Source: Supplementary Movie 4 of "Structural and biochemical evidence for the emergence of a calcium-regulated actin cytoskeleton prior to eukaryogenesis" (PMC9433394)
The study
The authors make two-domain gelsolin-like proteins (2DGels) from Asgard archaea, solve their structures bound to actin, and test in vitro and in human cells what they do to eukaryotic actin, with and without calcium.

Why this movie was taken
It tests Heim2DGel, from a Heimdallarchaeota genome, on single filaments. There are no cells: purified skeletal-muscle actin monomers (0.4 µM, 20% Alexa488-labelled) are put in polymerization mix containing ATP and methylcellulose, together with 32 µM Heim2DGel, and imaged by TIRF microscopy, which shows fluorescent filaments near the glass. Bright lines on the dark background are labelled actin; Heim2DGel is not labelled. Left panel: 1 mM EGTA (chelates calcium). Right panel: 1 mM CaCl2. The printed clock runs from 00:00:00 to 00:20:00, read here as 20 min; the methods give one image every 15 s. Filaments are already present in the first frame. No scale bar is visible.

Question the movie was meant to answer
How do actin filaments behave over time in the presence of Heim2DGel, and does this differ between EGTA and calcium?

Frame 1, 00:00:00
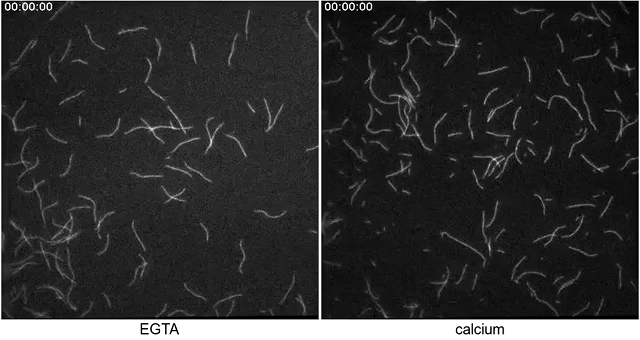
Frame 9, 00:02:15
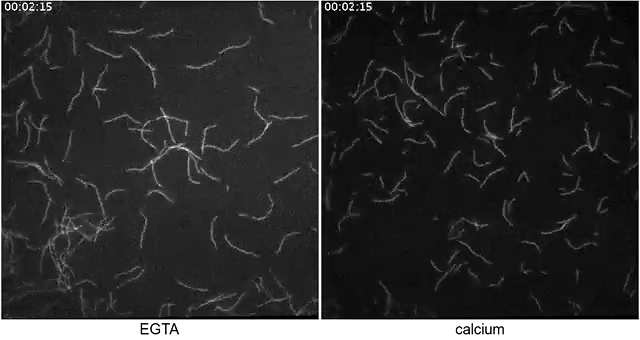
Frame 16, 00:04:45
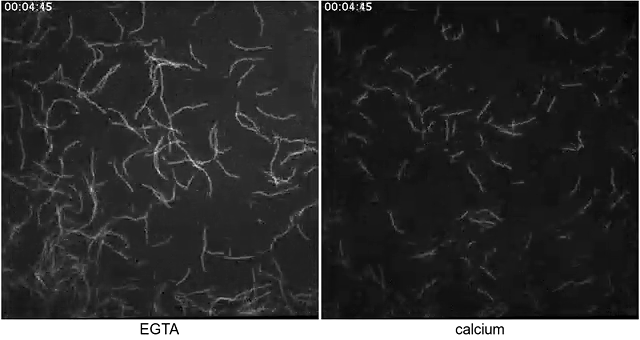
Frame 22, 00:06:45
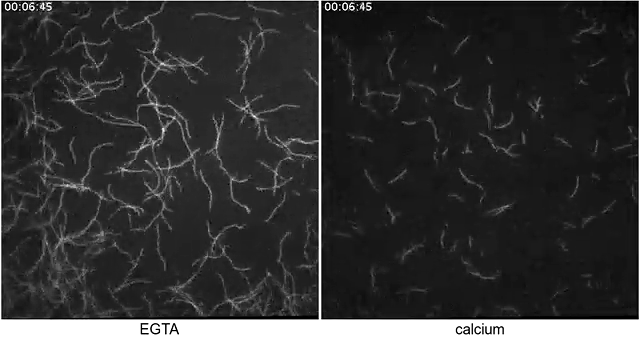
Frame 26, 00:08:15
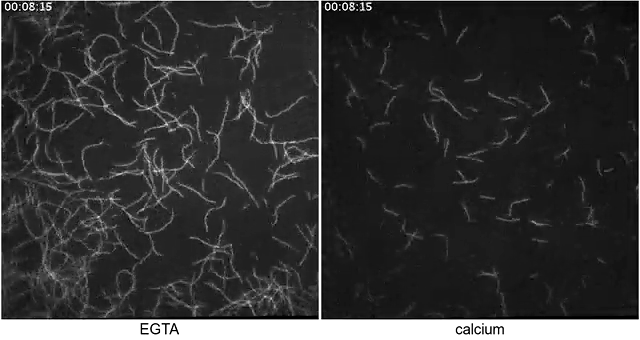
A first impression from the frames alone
In calcium, filaments start numerous and short, then whole filaments vanish faster than slow end-shortening would predict. Seen: at 00:00 calcium has more filaments, short pieces and dots than EGTA. By 06:45 visible filament has fallen to about half, while the resolved survivors are only modestly shorter. Known: if barbed ends are capped, loss must come from pointed ends, which exchange subunits slowly, so filaments of this length should shorten gradually rather than disappear whole. Inference: an initial burst of nucleation or severing before imaging, followed by release of capped filaments from the glass layer, severing into pieces too small to see, or faster disassembly driven by Heim2DGel, fits better than simple capped-end shrinkage. Blurrier images around 03:15–04:45 exaggerate the fall, but the sparse state remains in the sharper images near 10:00.

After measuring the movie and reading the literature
Calcium filaments thin out, then largely return
With calcium and the archaeal gelsolin, visible actin filament falls by roughly half in seven minutes (partly through video compression) and is mostly back by twenty minutes as somewhat shorter filaments, so this one movie does not show that filaments were destroyed, and the cause is untested.

What could not be tested comes first: there is one Heim2DGel movie, no actin-alone control, no measure of height above the glass and no reliable end-by-end tracking. The cause of the fall is therefore inferred.

The starting state is real. Calcium begins with about 128 filaments against 74 in EGTA, and many dots. Nucleation or severing before imaging could explain it, as could different start times.

The fall is real but inflated. Visible length drops 54% by 06:45, while video noise falls fourfold and filaments look wider. At frame 31, nearly as sharp as frame 1, the loss is 41% by length and 30% by number. Dimming frame 1 to match removes 7%; harsh simulated compression of a still dimmer frame removes up to 34%.

The first reader stopped too early. From about 14 min filament returns, reaching 83% of starting length at 20 min, with 108 filaments. The centre of the field returns fully; the left and right margins do not. The paper's Fig. 5h, showing only 0 and 20 min, agrees with the end point and hides the dip.

'Whole filaments vanish' is only weakly borne out. In frames 1-9, 3 of 373 objects disappeared outright between neighbouring frames. In frames 9-25 it was 27 of 613, against 16 of 601 arrivals; planted losses were detected in 656 of 802 trials, an upper bound. Isolated filaments are also about 25% shorter at 10 min and stay so. Real shortening is thus part of the story, and a near-exponential length spread lets shortening reduce number. The reader's kinetic argument against it is not decisive.

My leaning, about 40%, is that mobile filaments held down only by methylcellulose leave and re-enter the illuminated layer, with compression exaggerating the dip. Compression and contrast alone get about 15%. Together these imaging causes just outweigh disassembly; 'artefact' is a best guess, not a demonstration. Counting against a simple focus drift, filament brightness never recovers (centre 44.4, 33.4, 32.9 at frames 1, 31, 60).

Fast severing looks different: MKD1-2DGel in calcium breaks filaments into dots that never return, 1901 to 20 px. The two Loki panels dip only 2-5%, and MKD1 EGTA 13%.

The paper reports halted growth, attributed to sequestration, severing and capping, and plots some shrinking filaments. It does not, in what I read, report the dip or return. The nearest other paper opened, on Flightless-I, shows capping that nearly halts growth. What is left as new is a time course in one field. Tethered filaments, actin alone with calcium, and uncompressed images would settle it.

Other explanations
1. Partial disassembly (severing and/or end shortening, sequestration) as the main cause, then new filaments, about 20%. For: 25% shorter isolated filaments; 7-14 px pieces double (15 to 33); pyrene and pelleting in calcium (Fig. 4l, 5b); some plotted ends lose 6-9 subunits/s (Fig. 5i). Against: 83% of length returns with an 80-fold excess of Heim2DGel; dots do not multiply. Regrowth was not followed on any individual filament.
2. Slow end-shortening alone, about 15%. Isolated lengths above a 6 px cut have CV 0.72-0.92, near enough to exponential (1.0) that shortening can cut number with limited change in mean. So the first reader's argument against it fails as a proof. Against: the return.
3. Compression and contrast alone, about 15%. For: simulation removes up to 34%. Against: -41% at the sharp frame 31, where matched dimming removes 7%. EGTA is a weak control because its growth would hide a fall; its centre amplitude also drops (42 to 36).
4. Fast severing, about 5%. The same measurement sees it plainly in MKD1 calcium, where it is permanent.
5. Lateral drift or density fluctuation in one field, about 5%.
Early nucleation or severing before imaging could explain the high starting number; untestable, as imaging starts late and start times may differ.

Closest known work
PMC9433394 (source, opened): same movie; reports halted growth and single-filament rates. Left as new: only the dip-and-return time course of this one field. 
PMC7509490 (opened, passages): nearest other paper. Flightless-I gelsolin domains by TIRF; capping slows growth to 0.28 subunits/s, moderate nucleation, no severing, 0.5% methylcellulose on NEM-myosin glass. Same halted growth; the passages read show no dip and return. 
PMC2443286 (opened, passages): methylcellulose bundles F-actin above 0.2%; dense gels, no filament departures shown, so it does not test my explanation. 
PMC13553588 (opened by keyword; only references returned): gelsolin domain severing. 
PMC7948409, PMC4654503 (abstracts only).

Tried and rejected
Went against my first reading and changed it: brightness stays low while number returns, so reversible global defocus is disfavoured; isolated filaments are about 25% shorter, so 'unchanged lengths' was dropped; departures exceed arrivals in frames 9-17 (13 to 5) and slightly in 17-25 (14 to 11), which partly supports the first reader. My block quantization is not the real codec. Dense EGTA component counts were not used. One long filament followed by eye kept its length to frame 8 and was uncertain at frame 9 (n=1). A check returned nothing; rerun as a check.

